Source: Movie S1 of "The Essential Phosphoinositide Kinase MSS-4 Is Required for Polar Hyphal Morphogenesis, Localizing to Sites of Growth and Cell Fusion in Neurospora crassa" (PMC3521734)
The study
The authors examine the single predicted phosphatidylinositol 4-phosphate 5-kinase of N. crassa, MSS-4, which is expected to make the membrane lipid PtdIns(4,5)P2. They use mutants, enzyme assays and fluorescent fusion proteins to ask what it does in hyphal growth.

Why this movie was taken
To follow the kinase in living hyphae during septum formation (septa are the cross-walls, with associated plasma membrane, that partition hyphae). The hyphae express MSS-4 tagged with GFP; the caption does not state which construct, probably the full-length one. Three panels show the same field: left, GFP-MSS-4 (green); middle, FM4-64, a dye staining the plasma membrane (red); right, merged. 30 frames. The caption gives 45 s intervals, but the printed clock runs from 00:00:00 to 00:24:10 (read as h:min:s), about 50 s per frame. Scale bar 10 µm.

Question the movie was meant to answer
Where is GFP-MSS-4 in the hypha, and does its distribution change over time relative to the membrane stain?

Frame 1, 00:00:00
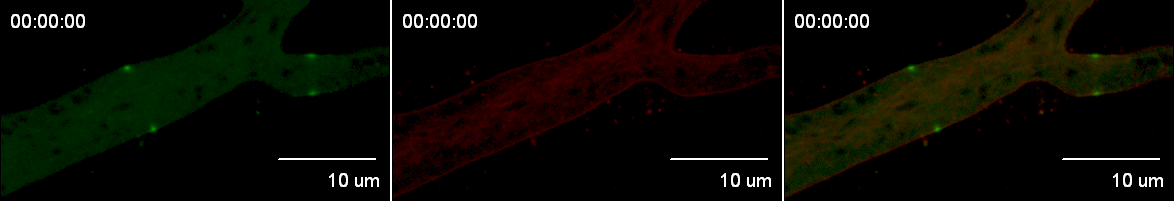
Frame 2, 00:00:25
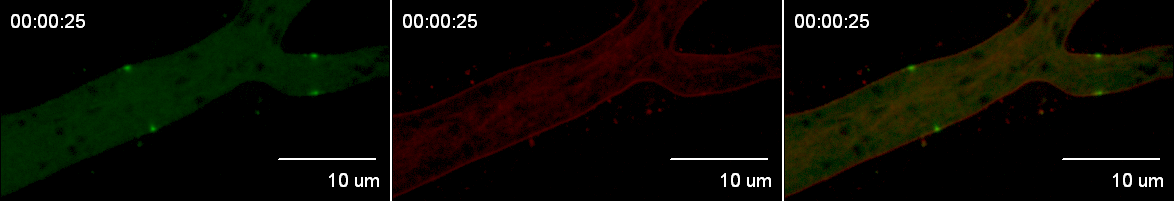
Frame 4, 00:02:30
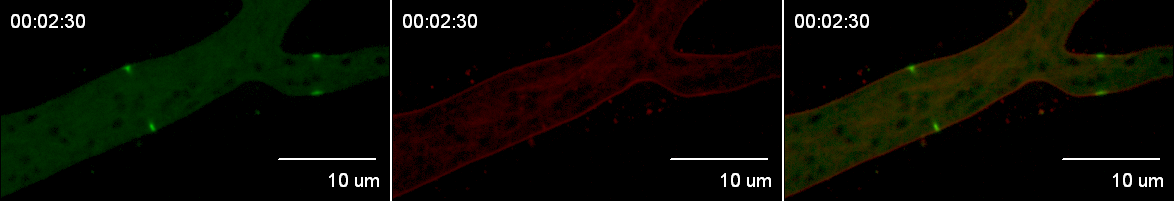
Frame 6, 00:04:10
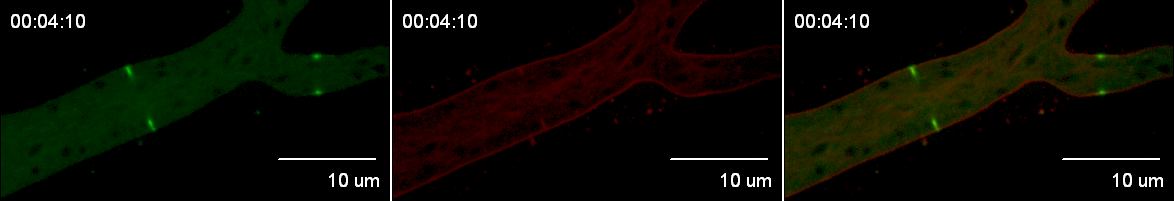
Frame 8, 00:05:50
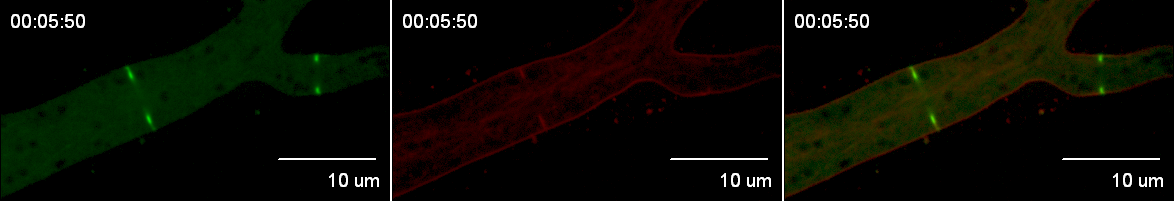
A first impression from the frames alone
The paired MSS-4 sites travel along the branch cortex before any membrane fold appears. Seen: both branch spots shift together by about 0.5-0.6 µm away from the main hypha along a stationary wall, stop by about 00:03:20, and only later move inward. The main pair does not slide. Established: a proto-ring migrates before constriction in other Neurospora hyphae. Inference: the kinase is tethered to the mobile ring assembly rather than to a fixed membrane patch, so the site of PtdIns(4,5)P2 production might be repositioned while the septum site is being chosen. The ring is not labelled.

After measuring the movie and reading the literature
Lipid-making enzyme shifts along wall before septum forms
In one side branch of a mould filament (one of two cross-walls filmed), two facing clusters of a lipid-making enzyme shifted together about half a micrometre along a motionless wall, stopped, and the new cross-wall then grew in where they had stopped.

What is missing comes first: no ring marker, no lipid sensor beside the kinase, no z-stack and no second movie of a septum. The claim rests on one septum of the two filmed.

A fungal hypha builds a cross-wall by assembling a cortical ring that tightens and draws membrane inward. The PtdIns(4,5)P2-making kinase MSS-4 marks two such sites here, each seen in section as a pair of spots.

In the side branch both spots shift along the wall, away from the main hypha, by 0.56-0.60 and 0.48-0.51 µm between frames 1 and 5, then settle. The cell outline stays still, and a bright membrane-dye patch level with the lower spot's start stays behind. A membrane fold appears only from frames 8-10, where the spots stopped. The observation is confirmed.

Some measurements cut against a simple slide. Half the shift falls in the first step, when frame 1 is dimmer; frames 2-5 alone give 0.25-0.27 µm. The patches broaden before narrowing, and brighten. A comparison with two fixed sites exchanging brightness clearly favours movement for the top patch but only modestly for the bottom. A tilted ring seen at changing depth would move both spots together, so the first reader's focus test was insufficient; constant branch width, continued movement and the thin septum make it unlikely.

The main pair does not slide (0.02 µm or less), but its fold is visible within the first few frames, so it neither repeats nor refutes the finding.

The best explanation is that MSS-4 is associated with an immature ring that is settling and condensing. Labelled actin in Neurospora shows a proto-ring migrating about 4 µm before ingrowth, alongside asymmetric condensation. The shift here is much shorter and slower. One-sided assembly and loss of a cortical band is the main rival and partly overlaps.

That lipid production is repositioned is inference. The paper's sensor labels the whole plasma membrane and formed septa, with no time series. Fission yeast rings slide when this lipid is low, which makes an anchoring role conceivable, but nothing here tests it.

The paper reports cortical MSS-4 rings that constrict; neither the text read nor Figs 5-7 describes a shift along the wall. What is left as new is small: a lipid kinase showing a ring behaviour already known from actin, in one septum. Imaging MSS-4 with myosin, from earlier and in several hyphae, would settle it.

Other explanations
1) Progressive, one-sided assembly and loss (treadmilling or condensation of a broad cortical band) with no structure carried along. FOR: patches broaden to 7-10 px then narrow; trailing satellite; intensity gain; for the bottom patch two fixed sites fit nearly as well (BIC difference 23). AGAINST: the top patch is poorly fitted by two fixed sites (BIC difference 190), but a continuous series of assembling sites was not excluded. About 25% as sole cause; it overlaps with the favoured account, since the published ring migration accompanies condensation.
2) Focus change through a tilted ring. This would move BOTH spots the same way, so the first reader's refuter does not exclude it. FOR: frame 1 dimmer; largest step is frames 1-2. AGAINST: branch width 41.6-42.4 px with no trend; 0.25-0.27 µm more shift over frames 2-5 at steady brightness; fixed FM4-64 patch; final septum about 3 px wide. About 6%. No z-stack exists, so not wholly excluded for the first step.
3) Stage or sample drift: excluded by registration, specks and main pair. Under 1%.
4) Flow of the membrane itself: the FM4-64 patch does not move, but a single patch on one side cannot exclude it. About 3%.

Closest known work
Nearest: PMC4011870 (opened, passages), Neurospora septal actomyosin tangle. Same: a cortical proto-ring shifts along the hypha before membrane ingrowth, then constricts. Differs: labelled actin, ~4 µm and faster; no lipid kinase. Its BUD-4 spots appear about 2 min and CHS-1 about 2:20 before ingrowth or constriction; MSS-4 here is present at least 5:50 before visible branch ingrowth (cross-study, conditions differ). LEFT AS NEW: only that a PI4P 5-kinase shows this pre-ingrowth shift, in 1 of 2 septa.
PMC3804505 (opened, passages): Neurospora SIN proteins form cortical rings before constriction, similar FM4-64 movies; no slide in passages read.
PMC11449445 (opened, passages): fission yeast rings slide when PtdIns(4,5)P2 is low; 1 of 13 wild-type and 12 of 15 duc1Δ rings slid. Concerns ring anchoring, not a kinase travelling with a ring.
PMC3998894 and PMC3653863 (opened, passages): Neurospora ring formation and septins; no pre-constriction slide found.
PMC12886786 (abstract opening only): PIPKIγ with septins at the ingressed mammalian furrow.

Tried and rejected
Stage drift (registration with imposed-shift control): rejected. Focus or tilt: disfavoured, not excluded for the frame 1-2 step. Two fixed sites exchanging brightness: rejected for the top patch, only weakly disfavoured for the bottom. My earlier statement that patch width barely changes is withdrawn: it varies 6-10 px and then narrows. Fold present during the slide: not detected through frame 7. Saturation: none. Main pair as a negative control: rejected, too far advanced. Movie S2: no septum. Speeds in frames 1-4: not used, irregular stamps. Crotch-edge and raw maximum-pixel wall readings in a check were noisy and not used.

